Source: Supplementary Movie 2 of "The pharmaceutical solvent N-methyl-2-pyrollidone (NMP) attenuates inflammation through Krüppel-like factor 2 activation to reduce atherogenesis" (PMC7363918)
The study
The authors ask whether the pharmaceutical solvent N-methyl-2-pyrrolidone (NMP) has biological activity of its own in cultured mouse and human cells and in a mouse model of atherosclerosis, with attention to the transcription factor KLF2, inflammation and monocyte adhesion to endothelium.

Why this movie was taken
It is one of a pair from a flow adhesion assay. Human THP-1 monocytic cells were added to a monolayer of human umbilical vein endothelial cells (HUVECs) in a flow chamber and incubated for 6 h with TNF-α (2.5 ng/ml), with or without 1 mM NMP. Re-circulating flow at 5 dyn/cm² was then applied and video recorded for 3 min. From file order this is probably the TNF-α plus NMP condition, but the caption and the frames do not state it. Single greyscale panel; no fluorescent marker is described for this assay. No clock or scale bar is visible in the frames supplied; the frame interval is not stated.

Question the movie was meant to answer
How do the THP-1 cells on the endothelial monolayer behave over time under flow?

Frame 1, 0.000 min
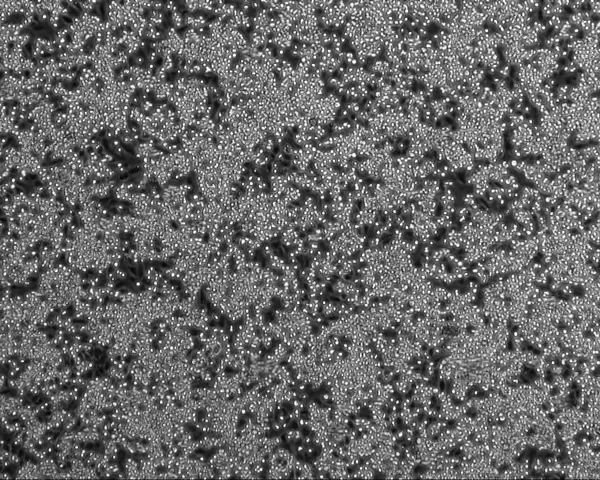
THP-1 monocytes have settled in huge numbers on a HUVEC monolayer, and the test is which of them are truly bound. TNF-α normally drives NF-κB in endothelial cells, so that over a few hours they display E-selectin, VCAM-1 and ICAM-1. Monocytes tether through selectin ligands such as PSGL-1, then arrest through the integrins VLA-4 and LFA-1. KLF2 opposes this programme: another KLF2 activator, tannic acid, lowers endothelial VCAM-1 and THP-1 adhesion (PMC5532219). If NMP acts similarly, fewer or weaker bonds should form. Nothing in the frame says whether this chamber received NMP or TNF-α alone, and file order is only a weak hint.

Flow at 5 dyn/cm², a modest shear within the range of venous vessels, will pull on every cell: those resting by gravity should wash off, weakly tethered ones may roll or slip, and firmly arrested ones should stay.

At this moment the monocytes, small, round and refractile in this unlabelled view, cover most of the endothelium in near-continuous crowded sheets. Dark gaps between them expose the flat, spread HUVECs, with only scattered monocytes on top. Because six hours of static contact lets cells accumulate whether bound or not, this density says little about adhesion strength. One frame also cannot show whether flow has begun, so this serves as the starting load.

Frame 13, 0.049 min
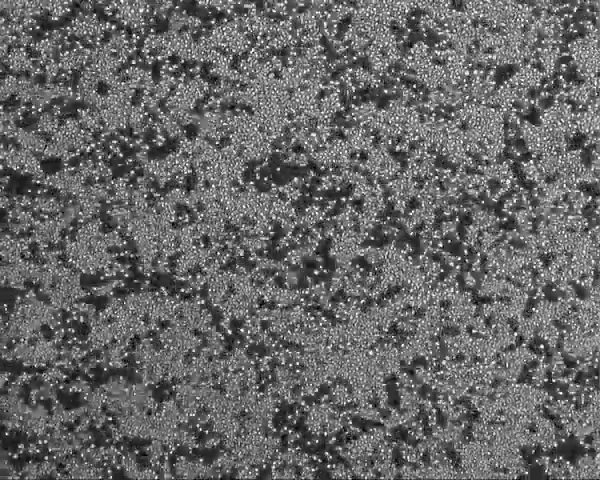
The monocyte carpet is already moving over the endothelium, so flow is on or ramping up and many THP-1 cells are held weakly. The first half-second is enough for gaps that exposed HUVECs to fill in while others open, and this continues for three seconds. The gaps change shape as well as position, so cells are moving relative to one another, probably sliding or rolling as a loose layer with neighbours dragging on each other.

Not everything moves. In about a fifth of the field the pattern of individual cells stays in register while the cells around it change, including dense patches that keep their cells in place. Those monocytes already resist the drag, as expected if integrins arrested them during the static incubation, although close packing could also hold them. Compression blur is heavy here, so the size of this fixed fraction is approximate.

Coverage stays about as dense as at the start, so there is no net wash-off yet; cells leaving a patch are probably replaced by others carried in.

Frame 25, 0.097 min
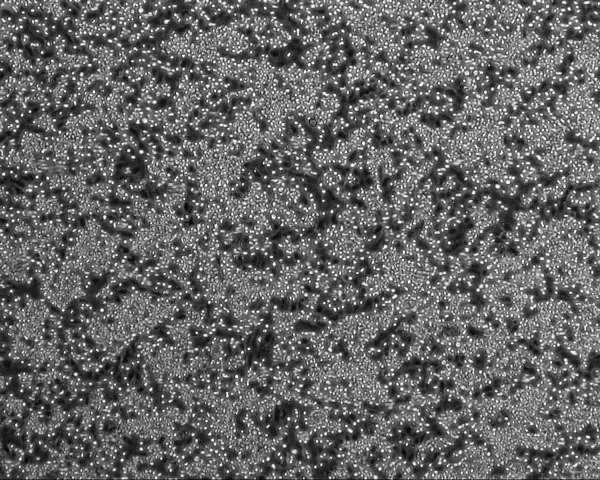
The loose monocyte layer keeps moving over the endothelium and is now starting to come apart, as expected if shear overcomes weak contacts between THP-1 cells as well as their hold on the HUVECs. Over these three seconds, gaps keep opening, closing and changing shape. The broad sheets give way to smaller clusters and separate cells, with a branching network of exposed, elongated HUVECs between them. The endothelium itself appears to stay in place as an intact layer.

Coverage is modestly thinner but remains high, and the thinning comes at the end of the interval, so wash-off is just beginning. The sharper image exaggerates the separation somewhat. Most visible monocytes are still round and refractile rather than flattened, which fits loose attachment but does not rule out integrin-mediated arrest.

The dense patches that held in the first seconds still keep individual cells in place while their neighbours exchange. They are therefore a stable fraction within a mobile layer, held either by their own bonds to HUVECs or by close packing.

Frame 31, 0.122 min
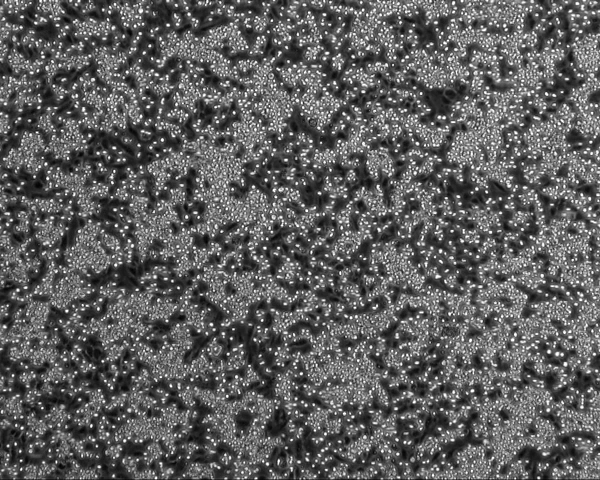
The monocyte layer is separating into cells that leave and islands that hold, and net wash-off has clearly started. Over this second and a half, roughly a tenth of the monocyte-covered area is lost, exposing more endothelium, though coverage is still high. Looser cells between the dense patches rearrange within a fraction of a second: gaps open onto bare HUVECs and some partly refill just as fast. That rapid exchange fits cells sliding or tumbling over the surface on few, short-lived bonds.

The patches that had kept their cells in place now stand out as islands because the mobile cells around them are thinning. Integrins bound to endothelial VCAM-1 and ICAM-1 could be anchoring them. Close packing could do the same by shielding cells from shear, or by LFA-1–ICAM-1 contacts between monocytes. At least some individual cells inside the islands stay in place, so these islands do not persist merely by exchanging members. Longer survival under flow would strengthen the case for true arrest.

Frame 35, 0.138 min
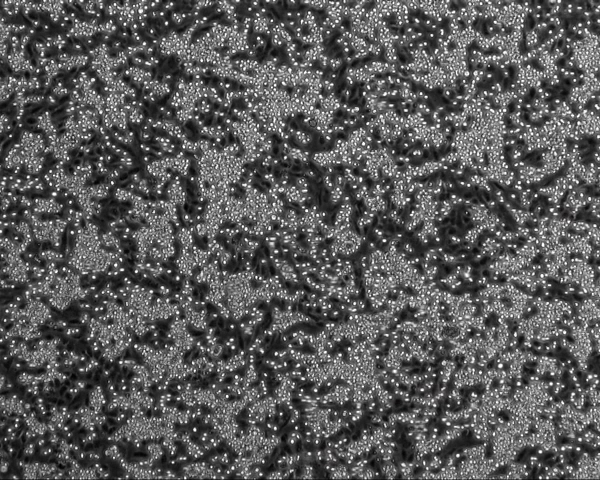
Shear is now clearing loosely held THP-1 cells quickly: in about one second roughly another tenth of the monocyte-covered area becomes bare HUVECs, although some gaps still partly refill. The dense islands keep their places against a stationary endothelium while the cells around them thin, and new clefts open along island borders. Loss is therefore outpacing replacement.

Some monocytes between the islands are smeared into short streaks. These cells are moving appreciably within a single exposure, probably skimming or tumbling with few or no load-bearing bonds. Borders may clear first because edge cells take more drag and have fewer neighbours to shelter them, but refilling shows that cells also arrive from elsewhere.

The islands' persistence supports anchorage, though it cannot by itself separate integrin arrest on HUVECs from mutual shielding or monocyte–monocyte cohesion.

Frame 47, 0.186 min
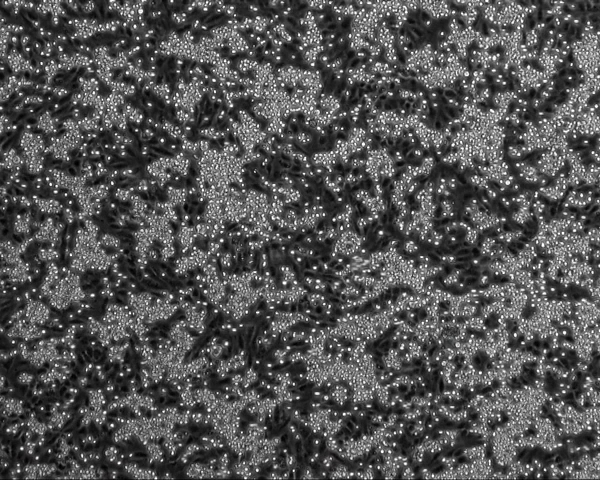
Loss of weakly held THP-1 cells continues but is already slowing. Over about three seconds a further sixth or so of the monocyte-covered area becomes bare HUVECs, most of it in the first half of the interval. Clearings widen between islands, where passing cells still briefly refill some gaps. Cells with few load-bearing bonds are being carried off faster than they are replaced, and fewer such cells remain.

The largest islands keep their positions and much of their outline while losing cells at some margins, so their resistance to flow has now lasted several seconds. That strengthens the case for anchorage, probably through VLA-4 and LFA-1 in at least some members. However, a few small groups smear together in single frames, suggesting that clumps travel as units. Monocyte–monocyte cohesion may therefore help hold islands together, with only some cells bound directly to endothelium.

Coverage remains high and most retained cells are still round. The treatment is not identified, so none of this retention can be assigned to NMP or its absence.

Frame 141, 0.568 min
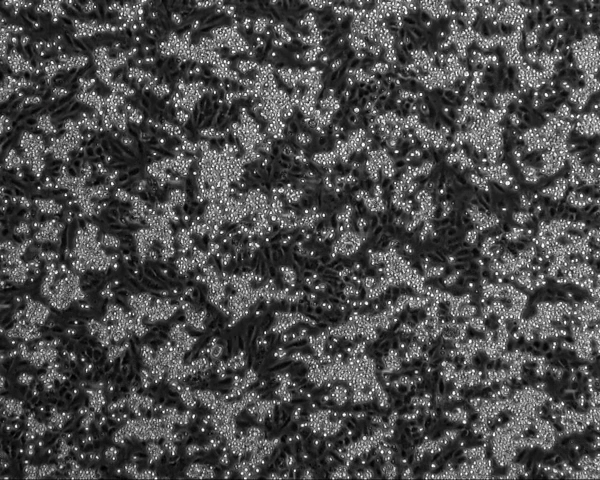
The THP-1 population is settling into a flow-resistant remainder, as the weakly held cells run out. Over about 23 seconds, the clearings between islands lose many of their scattered cells and widen into continuous tracts of bare HUVECs. Most of this loss comes in roughly the first half, and it then slows, as expected if the cells with the fewest load-bearing bonds detach first.

The larger islands, and many small groups and single cells, keep their positions throughout. Isolated cells that stay have no neighbours to shelter them, so their persistence supports direct anchorage to endothelium, probably through VLA-4 and LFA-1. Islands can also fail collectively: near 0.43 min a bridge of cells between two neighbouring islands disappears within about half a second, opening a clean cleft onto HUVECs. That fits cells cohering to one another above a few failing anchors, so cohesion can pull cells away together as well as help keep them.

Occasional smeared clumps cross the field without lodging, strengthening the case that some cells travel as aggregates, whether newly detached or re-circulated. The rapid refilling of the opening seconds has largely subsided.

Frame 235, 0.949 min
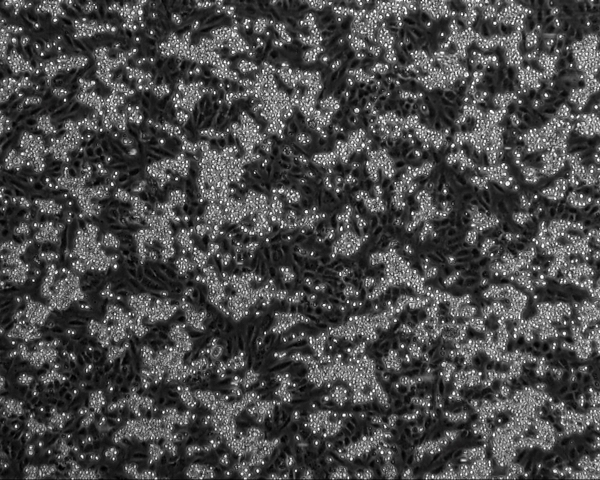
Shear is now only trimming the retained THP-1 population, so most of the remaining cells have enough bonding or shelter to resist 5 dyn/cm². Over another 23 seconds, the large islands and nearly all isolated cells keep their positions on an intact HUVEC layer. Small, piecemeal losses continue from loose groups and island margins, and coverage has almost levelled off by the end. This slow attrition suggests a range of bond strengths, in which marginal cells fail one by one while firmly held ones persist. One isolated cell instead creeps two to three cell widths downstream across a clearing, as if its bonds break and re-form without arresting it.

Compact clumps and single cells still pass, mostly along one common axis, and are gone by later views. They are therefore being carried by the stream without arresting, even where endothelium is bare. Brief contact at speed probably gives integrins too little time to engage, whereas retained cells had six static hours. Retained cells mostly stay round with no clear spreading, so this shows stable attachment but no evident progression towards transmigration.

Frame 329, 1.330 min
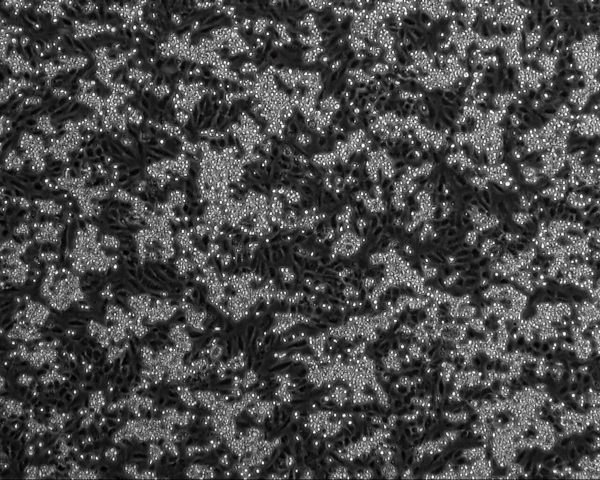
The retained THP-1 population is at a plateau, with detachment slowed to occasional losses. Over about 23 seconds at sustained flow, nearly all the islands, and almost every single cell on otherwise bare HUVECs, keep their positions and outlines. Only slight trimming appears at a few loose margins. Shear has probably removed most cells it can detach quickly, leaving cells with enough integrin bonds or shelter to share the load. Steady rolling is absent from nearly all retained cells, which favours firm arrest over repeated tethering.

A continuing stream of single cells, with some small clumps, passes downstream over them, yet no new cell is clearly left behind on bare endothelium. Re-circulated or newly detached monocytes are therefore plentiful but very seldom recruited. The endothelium stays continuous, with no visible retraction or realignment; flow-driven realignment usually takes hours. Most retained monocytes remain round, so strong attachment has still not become obvious spreading or crawling.

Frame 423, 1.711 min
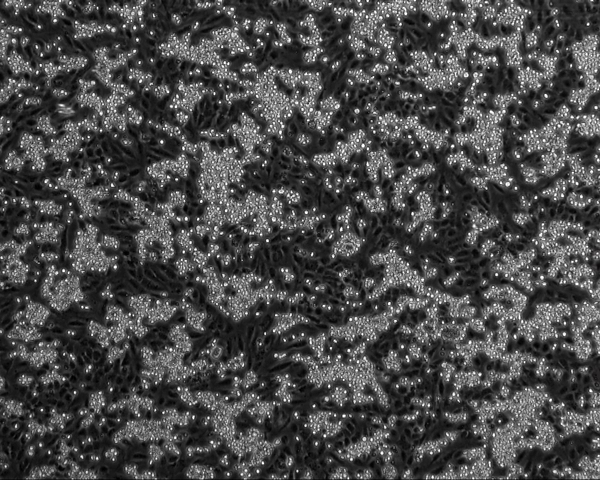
The retained THP-1 population stays at its plateau: over another 23 seconds of shear, essentially all the islands, and nearly all isolated cells on bare HUVECs, hold their positions and outlines. Bonds under constant load keep breaking, so cells that stay put this long probably have many integrin bonds that share the force and re-form faster than they fail. Crowding may still shelter cells inside islands, but it cannot account for the isolated ones.

The exception is the isolated cell that had been creeping downstream: it reaches an island and now works its way along the margin instead of stopping. This looks like slow rolling, with contacts to HUVECs or to bound monocytes breaking and re-forming. Meanwhile single cells and compact clumps keep streaming past, including a clump crossing the clearing beside that island now, and no passing cell has clearly lodged. Contact with bound monocytes therefore slows a cell without necessarily arresting it.

The plateau shows that the remaining bonds withstand this shear, but it does not identify the treatment or measure any NMP effect.

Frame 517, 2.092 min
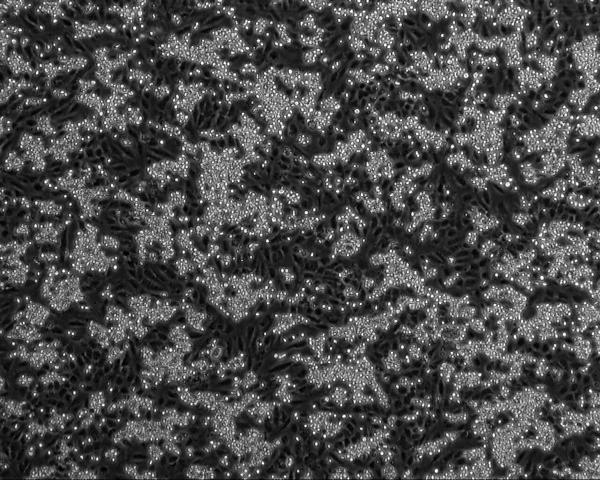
The retained THP-1 population stays at its plateau. Over another 23 seconds of shear, the islands and nearly all isolated cells on bare HUVECs keep their positions, with only changes of a cell or two at loose edges. Lasting arrivals and detachments are therefore both rare, and the monocytes still present are probably held by integrin bonds numerous enough to re-form as individual ones break.

The clump crossing a clearing in the previous view has gone. The cell creeping along that island's margin moves faster over the next four or five seconds, then is no longer distinguishable there; it either released or slipped in among the margin cells. Other cells and small clumps smear across islands and clearings and are gone seconds later, leaving outlines intact. They may pass just above the bound cells, but either way they neither lodge nor visibly dislodge them, so proximity to bound monocytes does not ensure capture.

The rest of the retained cells show no clear rolling, spreading or crawling, and the endothelium remains continuous beneath them.

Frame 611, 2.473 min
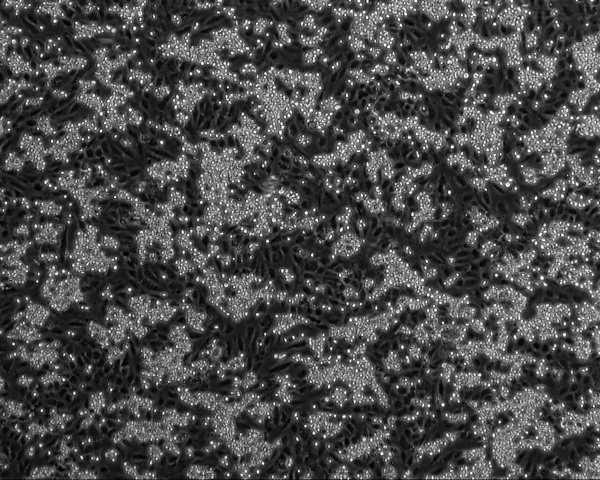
The retained THP-1 population is effectively unchanged after another 23 seconds of shear: islands, their margins and nearly all isolated cells on bare HUVECs keep their places. Most of these cells have now held for well over a minute, so continued loading has not visibly worn down their attachments. Integrin bonds that are replaced as they break remain the likeliest explanation, although this movie cannot identify the receptors.

One marginal cell shows what failure looks like: it rolls slowly around the rim of an island for about ten seconds, reaches the downstream tip and then is gone. Its bonds were enough to slow it but not to hold it. Suspended cells and clumps are still arriving. A large one has crossed about two-fifths of the field in 1.5 seconds, roughly 40 cell widths per second, and is now over a clearing beside a large island. At that speed it is being carried by the stream, with no sign of tethering.

Fresh recruitment contributes little to the plateau. Adhesion here mainly reflects contacts made before flow, which is the stage where a treatment that lowers adhesion molecules would be expected to act.

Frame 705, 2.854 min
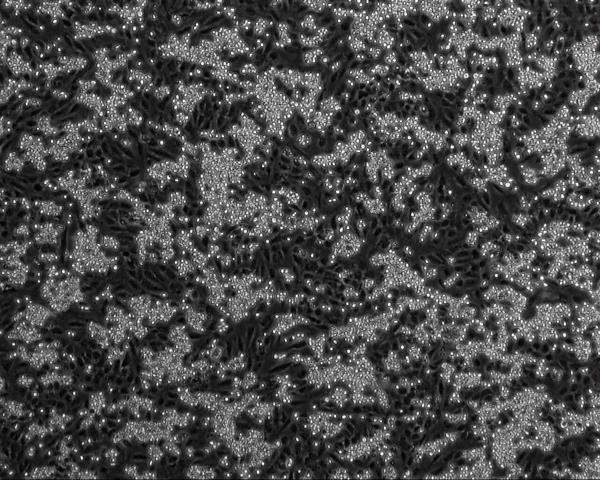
The retained THP-1 population holds the same plateau. Over another 23 seconds of shear, the islands and nearly all isolated cells on bare HUVECs stay in place, without clear rolling or spreading. The quick early loss followed by this long hold fits a mixed population: poorly bonded cells left first, and those remaining probably share the load across many integrin bonds, with some sheltered by neighbours.

The clump crossing the clearing in the last view keeps going at the same pace and leaves the field without lodging. Now a small group of round, sharply resolved cells lies over a clearing that was bare a moment before. It has been travelling downstream for about two seconds at roughly 20 cell widths per second, half the speed of the large clump, so it is passing rather than captured. Its slower pace probably means that it runs closer to the endothelium, where the fluid moves more slowly; weak, brief contacts could add to this.

Shear-resistant adhesion therefore persists under TNF-α. What NMP does to it depends on comparison with the paired chamber.

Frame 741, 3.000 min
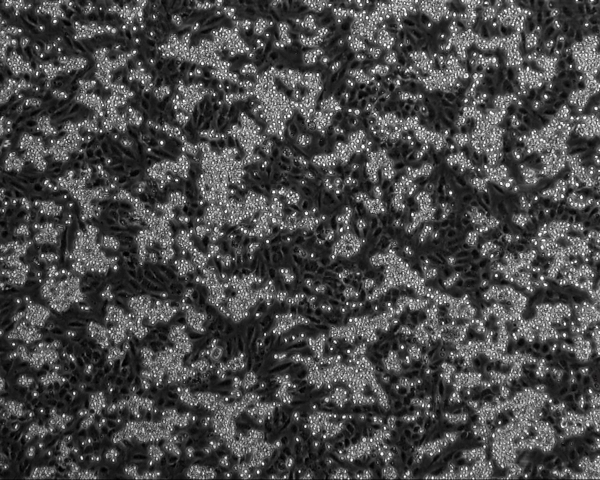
The THP-1 cells still present hold their plateau to the end. Over these last nine seconds, the islands and isolated cells on bare HUVECs keep their places, with no clear net loss, rolling or spreading. That again fits integrin bonds that re-form as others break, although the receptors are not identified here.

The small group seen crossing a clearing in the last view continues downstream at the same pace and passes on, leaving bare endothelium. Other cells and clumps also pass without adding to island margins.

Suspended cells thus keep meeting TNF-α-treated endothelium without clear lasting capture, while cells that settled before flow resist 5 dyn/cm². Monocytes still cover a little under half of the field. In the paired chamber, from a similarly crowded start, they end up on only about a twentieth. Since NMP has reported anti-inflammatory and anti-atherogenic effects (PMC9884426), the sparser chamber is more likely the NMP-treated one and this the TNF-α-alone control, contrary to what file order suggests. That assignment is an inference, because neither movie is labelled.

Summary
TNF-α normally drives endothelial cells to display E-selectin, VCAM-1 and ICAM-1, which monocytes bind through selectin ligands and the integrins VLA-4 and LFA-1. Here, flow sorts THP-1 cells that settled during static contact by how well they resist shear. At 0.000 min they cover most of the HUVECs in crowded sheets, bound or not. By 0.049 min a loose layer is moving, with gaps opening and refilling, but dense patches covering about a fifth of the field already keep their cells in place. Net loss is clear from about 0.1 min, fastest near 0.11–0.15 min, and mostly complete by about 0.4 min. The patches are left standing as islands. Near 0.43 min a bridge between two islands goes within about half a second, so some loss is collective. From about 0.9 to 3.000 min the islands and more than nine in ten isolated cells stay put on a continuous HUVEC layer. A stream of single cells and clumps passes without clear lasting capture. The survivors are probably held by many integrin bonds, helped in islands by neighbours, but no receptor was visualised.

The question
This movie answers the behavioural question clearly at population level. Under flow, THP-1 cells behave as two populations: a loose fraction that slides, tumbles and mostly leaves within the first half minute, and a large fraction that remains stationary. Monocyte-covered area falls by roughly half, then stays level; comparing 0.000, 0.122 and 0.949 min shows the clearing, and 0.949, 2.092 and 3.000 min the plateau. Retained cells show no clear spreading. A few isolated cells creep downstream by up to about one and a half cell widths in two minutes, and rare ones roll slowly along island margins before they are lost from view. Individual paths in the opening seconds cannot be resolved for the mobile cells.

The NMP question needs the paired movie. From a similarly crowded start, that chamber clears until monocytes cover about a twentieth of the field, against a little under half here. Given reported anti-inflammatory and anti-atherogenic effects of NMP (PMC9884426), this is more likely the TNF-α-alone chamber. That is an inference from one field per condition: neither movie is labelled, and file order suggests the reverse.

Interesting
1. Retained THP-1 cells form islands beside nearly bare HUVECs, and these held from the first seconds. This could reflect patchy VCAM-1 or ICAM-1, monocyte–monocyte cohesion, mutual shielding or uneven settling. The pattern is certain, its cause is not; the sudden loss of an island bridge favours some cohesion. Staining the adhesion molecules after flow, seeding sparsely, and blocking LFA-1 or VLA-4 would separate these.

2. Suspended cells and clumps do not clearly lodge, even on exposed endothelium, although many are passing at any moment during the plateau, at roughly 10 to 40 cell widths per second. Stable adhesion may need long static contact, or the remaining suspended cells may be poor binders. I am fairly confident of the rarity, not the reason. Fresh labelled THP-1 cells perfused over equally treated HUVECs, with varied static contact times, would test this.

3. Retained cells stay round despite resisting shear, so firm arrest may be uncoupled from spreading. Confidence is moderate, because low magnification could hide small protrusions and three minutes is short. Higher-magnification actin imaging for longer, with primary monocytes or added chemokine, would test whether activation is limiting.

